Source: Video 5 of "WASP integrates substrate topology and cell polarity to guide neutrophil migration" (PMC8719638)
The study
The authors use differentiated HL-60 cells, a human neutrophil-like line, to ask where the actin regulator WASP goes in migrating cells and how the shape of the substrate affects it. Beads stuck to fibronectin-coated glass push the ventral plasma membrane inward as cells crawl over them under an agarose pad.

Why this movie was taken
To follow membrane and WASP together over time at beads, viewed in the plane of the ventral surface. Left panel: plasma membrane (magenta, CellMask Deep Red dye, 2D STED). Middle: WASP tagged at its endogenous locus with mNeonGreen2 (blue-green-yellow colour map, confocal). Right: merge. The beads themselves are not shown; they are probably 500 nm, as in the companion figure, but the caption does not give the size. White arrows mark sites picked by the authors. The printed clock (min:s) runs from 00:00 to 04:27 over 90 frames, about 3 s apart. Room temperature. Scale bar 1 µm.

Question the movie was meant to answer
How do the membrane and the WASP signal at beads look over time as cells move over them, and how do the two relate?

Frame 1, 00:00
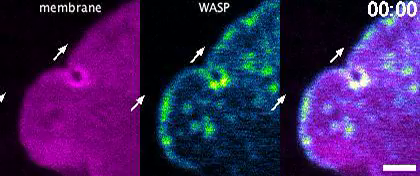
A neutrophil-like HL-60 cell is squeezed between fibronectin-coated glass and agarose, so its ventral membrane has to drape over any bead it crawls across. Each bead pushes that membrane inward into a small, steeply curved pocket. In a slice through the ventral plane, the pocket's wall appears as a ring of membrane dye around an unstained core. WASP, once activated at the membrane (classically by Cdc42 and phosphoinositides), turns on Arp2/3 to nucleate branched actin. The movie tests whether WASP gathers where a bead bends the membrane, and when it does so relative to the pocket forming.

One pocket already exists, in a notch of the cell margin: the membrane forms a ring roughly 0.7 µm across, which would fit a bead of about 500 nm. WASP is already concentrated there, but unevenly, strongest on the side facing the cell interior and weak toward the open edge. Perhaps the membrane has wrapped that inner side more fully. WASP also lies in patches along the cell margin, likely the advancing front, and in ventral puncta without obvious membrane rings, so beads are not its only location. Both arrows lie on cell-free glass, perhaps marking sites the cell has yet to reach. One frame cannot show the order of events.

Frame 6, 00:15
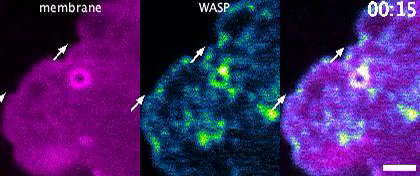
The cell advances past the bead and encloses it. The margin fills the notch and moves outward by about 0.5 µm in places, while the membrane ring barely shifts, as expected if the bead is stuck to the glass and the cell flows over it. With the open side closed, the ring is rounder and more even.

WASP stays at this pocket throughout but keeps rearranging around it: a C facing the cell interior until about 00:09, then patches that include the formerly weak outer side, with the brightest spot on the upper rim by 00:15. This fits the idea that WASP follows the membrane as it wraps the bead, and suggests continual exchange rather than a fixed coat.

WASP patches elsewhere come and go within seconds, including a bright new one deeper in the cell with no visible ring. A mobile membrane spot, probably a vesicle, carries no matching WASP. The margin has just reached both arrowed sites, with no pocket there yet.

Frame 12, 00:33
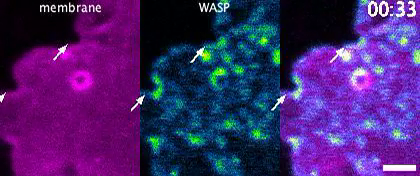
The cell now meets the far-margin arrowed site, and WASP gathers there. It brightens by 00:21 where the edge is only slightly indented, and stays put while the lobe beside it bulges outward, so by 00:33 it lines a deep cup as a C. A stuck bead probably holds the edge there while the cell flows around it, as it did at the first pocket. Nearby convex edges carry only a thin WASP rim, consistent with a preference for inward-bent membrane. WASP also marks a second shallow bend, lower on the margin, from about 00:12–00:18.

The upper arrowed site is less simple. Just inside the edge a WASP patch appears by about 00:21, and a bright membrane spot joins it by 00:30–00:33. This pair lies about 0.5 µm from the notch where the lobe meets the neighbouring margin, so it may be a separate fold or vesicle rather than membrane bending over the same obstacle. The notch itself has stayed in place since about 00:12 while the lobe advances beside it, as if caught on a bead, yet carries only modest WASP.

The enclosed pocket keeps a complete membrane ring, yet its WASP shrinks to a C. This weakens my earlier idea that WASP simply follows how fully membrane wraps the bead.

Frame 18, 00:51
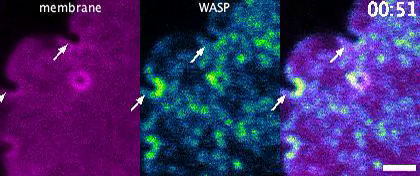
The bend sites now differ sharply in how much WASP they hold. At the far-margin site, the cup stays put while the lobe beside it pushes about 0.2 µm further out, so the cell is still flowing around a probable bead. WASP keeps lining the cup wall for the whole interval and forms a thick, bright C by 00:51, which suggests recruitment lasts as long as the bend does.

Near the upper arrow, the membrane spot inside the edge fades by about 00:42–00:45, while the ring nearby persists. Its WASP patch outlasts it by a few seconds, then is nearly gone by 00:51. That membrane probably flattened, moved off or left the focal plane; lying half a micrometre from the notch, it looks like a short-lived structure of its own. The notch deepens into a narrow cleft as the lobe closes in, but holds little WASP, so a dent in the outline does not bring strong recruitment at once.

The lower, unarrowed bend, already marked by a WASP patch, deepens into a cup and by 00:51 WASP lines it as a crescent. The enclosed pocket still carries uneven, shifting WASP, mainly on the side toward the advancing lobe.

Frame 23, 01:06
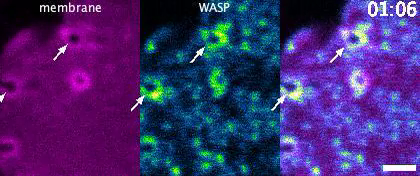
The cell now seals membrane over the upper arrowed site, and WASP is there before closure is complete. The upper cleft, with little WASP at 00:51, gains a weak patch on its inner wall at 00:54 and a clear C by 00:57–01:00, while still opening outward. The membrane seals around a dark core by 01:03, and WASP patches nearly encircle it by 01:06. The edge had been caught here since about 00:12, probably by a bead, so strong recruitment came some 40 s after the first dent, as the cleft narrowed to a pocket. It therefore needs no closed ring, but may need a deeper or tighter bend than the first notch gave, or some local signal that arrives later.

The far-margin cup also narrows toward a pocket, its WASP spreading from the inner wall around the sides. The lower cup deepens while its WASP flickers and becomes patchy, with no steady gain or loss, so the amount does not simply scale with bending. The oldest pocket's WASP still shifts around a steady membrane ring.

Between the arrowed sites, part of the lobe loses membrane signal, perhaps by lifting off the glass or retracting.

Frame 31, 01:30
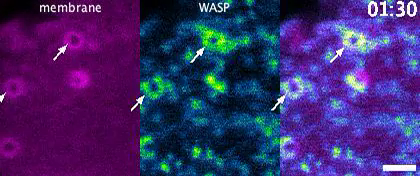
The cell finishes sealing membrane around the probable beads at the far-margin site and in the lower cup, while WASP stays at both. At the far-margin site, WASP spreads from a C on the inner wall to an almost even ring by 01:27 as the membrane closes around a dark core, then turns patchier. The lower cup closes by about 01:15, and its WASP shifts to the outer side, where it had been open. Here WASP may favour newly bent membrane, but one pocket cannot establish that.

The upper pocket stays enclosed as the margin fills in beside it. Its WASP now encircles the core and extends as bands along the neighbouring membrane.

The oldest pocket changes differently. WASP there rises by about 40% to a peak near 01:18; then from about 01:21 the core fills with membrane dye, while WASP contracts from a C to a short, bright bar on one side and starts to fall. Actin assembled by that burst of WASP may squeeze the pocket, or the pocket may be getting shallower; a general focus shift is unlikely because neighbouring cores stay dark. WASP persists for over a minute here, without matching the membrane's outline.

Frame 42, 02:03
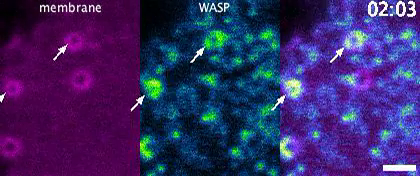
WASP recruitment now changes independently at each enclosed pocket, even though the probable beads stay in place. At the far-margin pocket, WASP thins to broken patches by about 01:42–01:48, some 40% below its 01:24 level, then recovers almost fully by 02:03, now as a bright cluster over the core instead of a ring. The membrane ring has become smaller and its core less dark, so the pocket may be narrowing in this plane, perhaps as new branched actin pushes on its wall, though actin is not imaged. The upper ring also narrows and loses core contrast, more slowly. Its flanking WASP bands fade by about 01:36 and one returns briefly at 01:54, while WASP stays around its wall and begins to spread over the core.

The oldest pocket goes the other way. It stays filled until 01:54 while its WASP falls to less than half of the 01:18 peak, then its core reopens abruptly, within one 3 s step, by 01:57. WASP is a small patch beside the ring by 02:03. My suggestion that it was getting shallower or narrower was at most temporary, and the delay suggests that loss of WASP, or of the actin it made, let the membrane spring back. A clear, closed ring can carry little WASP, so inward curvature alone does not set the amount. The lower pocket's WASP dims slightly, then returns as a thick C, still on its outer side.

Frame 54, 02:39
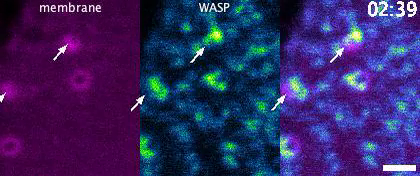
Both arrowed pockets now collapse in this plane, and WASP becomes one-sided. At the far-margin site the membrane ring fills into a spot by about 02:15–02:21, and the upper ring does the same by about 02:24–02:27. In each, WASP had spread over the core several seconds before the ring disappeared. Both spots end roughly 0.15–0.2 µm from the old ring centre in the same direction, which at the far-margin site is the side where its cup had been open but at the upper site runs mostly along the margin. WASP condenses on the opposite side: a thick bar facing the cell interior at the far-margin site, a compact patch at the upper one. The other two rings stay open and in place, so a general focus change or whole-cell drift is unlikely.

Branched actin nucleated beside WASP may be pushing these invaginations sideways or squeezing them, perhaps toward pinching off. A shifting bead or local membrane tilt could look similar, and neither actin nor scission is visible. The oldest pocket filled in alongside a WASP bar earlier, then reopened, so collapse need not be final.

That oldest pocket now regains WASP, from a faint arc to a thick C by 02:39, without obvious change in its ring. This supports repeated recruitment to a persistent invagination.

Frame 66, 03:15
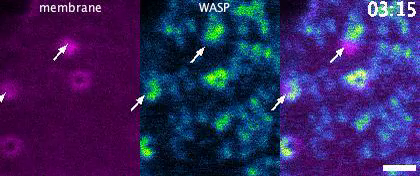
The two arrowed invaginations stay collapsed to membrane spots with WASP to one side, but their arrangements now diverge. At the upper site, the membrane shifts slightly away by about 03:03. The WASP patch then moves the opposite way, widening their separation from about 0.3 µm at 02:39 to about 0.5 µm by 03:15, as WASP dims and broadens. Actin nucleated at the patch may push the two apart, or WASP may be leaving membrane that has tilted or moved out of plane. At the far-margin site WASP stays attached: a bright, compact patch at 02:45 lengthens into a band hugging the spot, then dims.

Neither spot vanishes or travels off, so this interval adds no support for my suggestion of pinching off.

The oldest pocket gains WASP again, from a one-sided patch at 02:57 to nearly encircling its steady ring by 03:15, when the total has almost returned to its level at the earlier filling, about two minutes before. This time the core is still open. The lower pocket keeps WASP on its outer side. WASP continues to redistribute independently at each persistent pocket.

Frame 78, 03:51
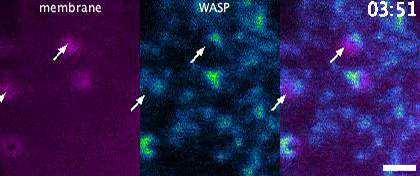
The oldest pocket now collapses in this plane for a second time. Its ring keeps an open core until about 03:21, fills in from about 03:27, and by 03:51 is a diffuse spot about 0.1 µm deeper in the cell. As in the first cycle, filling begins within about ten seconds of a WASP peak (near 03:15) and WASP falls as the core stays filled, contracting from near-encirclement to a compact wedge on the margin-facing side. At the far-margin site WASP lies on the interior side of the spot instead, so neither whole-cell drift nor an offset between channels explains the pattern. Local actin assembly beside WASP may squeeze or tilt the invagination, though loss of depth would look similar. The lower pocket keeps its open ring and outer C of WASP, arguing against a general focus change.

At the upper site, WASP returns to the membrane's side by about 03:21, shrinking and dimming, so the separation I described was transient and gives little support for progressive pushing apart. At the far-margin site, WASP stays bright until about 03:27, then fades to a faint patch while the membrane spot persists. Diffuse WASP across the cell also drops by about a fifth from 03:15, but the lower pocket holds its level, so the much larger loss at the arrowed spots is local. Collapsed membrane therefore does not keep WASP at a fixed level.

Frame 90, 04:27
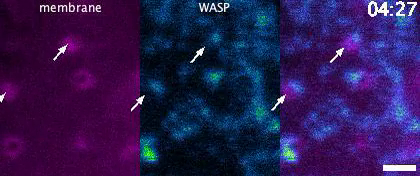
The oldest pocket reopens: its membrane spot regains an open core from about 04:06–04:09 and forms a clear ring by 04:15–04:27, while WASP contracts from a wedge to a smaller, dimmer patch, still on the margin-facing side. This is the second cycle of a WASP peak, filling, and reopening after WASP has dropped below half of that peak, although this reopening is gradual where the first was abrupt. It suggests reversible squeezing or tilting, perhaps by local actin that then disassembles; focus or depth changes remain possible.

The arrowed invaginations stay collapsed. WASP becomes nearly undetectable at the upper one by 04:15–04:21, with only a faint return, and remains a weak, fluctuating patch at the far-margin one. The lower pocket keeps strong WASP on its outer side, as much as it had when its ring was newly closed, so bleaching alone cannot explain the loss elsewhere. A new membrane spot between it and the cell interior, clear by 04:06, stays nearly in place for 20 s and carries no matching WASP; it could be a docked vesicle or another invagination.

Overall, WASP arrives once membrane bends around probable beads, promptly at one arrowed site and late at the other, and often persists for minutes. Its amount and position then vary from pocket to pocket without simply following the membrane's outline.

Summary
A neutrophil-like cell spreads under agarose over glass-bound beads, which probably push its ventral membrane into steep pockets. WASP, an activator of Arp2/3-driven branched actin assembly, collects there.

One pocket already carries WASP at 00:00, and the advancing margin encloses it by 00:15. At the far-margin arrowed site, WASP lines a deepening cup from about 00:21. At the upper one the edge is caught from about 00:12, but strong WASP comes only at 00:54–01:00, just before membrane seals at about 01:03; an earlier WASP and membrane patch near that arrow lies 0.5 µm away and fades. By 01:30 membrane rings mark four pockets, all with WASP.

WASP then rearranges around each pocket independently. Both arrowed rings narrow and fill into spots by about 02:27, with WASP to one side (interior at the far-margin site, roughly along the margin at the upper one), and WASP is weak there by 04:27. The oldest pocket fills and reopens twice, each time after a WASP peak. The lower keeps an open ring and steady WASP. Branched actin may be squeezing or tilting pockets, but actin was not imaged.

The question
The movie answers the first part clearly: WASP concentrates where membrane bends inward at probable beads, starting while pockets are still open (far-margin site, 00:21–00:51; upper site, 00:54–01:03), and can remain for minutes. In other cells and reconstituted systems, the F-BAR protein FBP17 senses such curvature and, with Cdc42, clusters the related N-WASP (PMC12864879). Extra membrane alone does not explain the signal, because the membrane spot at 03:15 is displaced from its WASP.

It answers the relationship only partly. WASP comes tens of seconds after the first dent at the upper site, is patchy around rings at 01:30, one-sided at 03:15 and faint beside persistent membrane at 04:27, so inward bending favours recruitment without setting its amount. The late fading is mostly local: the arrowed sites lose about three quarters or more of their displayed WASP excess while the lower pocket loses none, so bleaching alone cannot explain it. In the companion 200 nm bead movie, WASP diminishes as beads reach the cell rear; ageing of these sites behind the front could contribute. Beads are unseen, depth is unresolved, and a few sites cannot establish causality.

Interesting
1. Reversible filling. The oldest pocket's WASP peaks near 01:18 and 03:15; its core fills from about 01:21 and 03:27 and reopens by 01:57 (abruptly) and 04:09, after WASP has fallen below half its peak. A pulse of WASP and actin may squeeze the neck and then release it. In other immune cells, F-BAR proteins and actin machinery assemble rhythmically with membrane shape (PMC5762918). I am confident of the two cycles, but not of the cause, as depth changes could mimic them. Fast 3D imaging with an actin reporter, with and without Arp2/3 inhibition, would test this.

2. One-sided WASP. WASP sits beside collapsed membrane, on different sides at different pockets (02:39–04:27), so a uniform channel offset is unlikely. It could mark asymmetric pushing or a tilted invagination. The asymmetry is fairly certain, its meaning speculative. Imaging labelled beads, membrane and actin together in 3D would separate these.

3. WASP away from pockets. Ventral WASP puncta appear without rings throughout, while a membrane spot at 04:06–04:27 lacks matching WASP. The authors' companion movie shows WASP and clathrin staying apart in migrating HL-60 cells, so clathrin-coated pits are unlikely. The puncta may be bends too small to resolve, or adhesive sites; WASP supports podosomes in other myeloid cells (PMC3037472). Their presence is clear, their identity unknown. Co-imaging actin and adhesion markers, plus electron microscopy, could identify them.

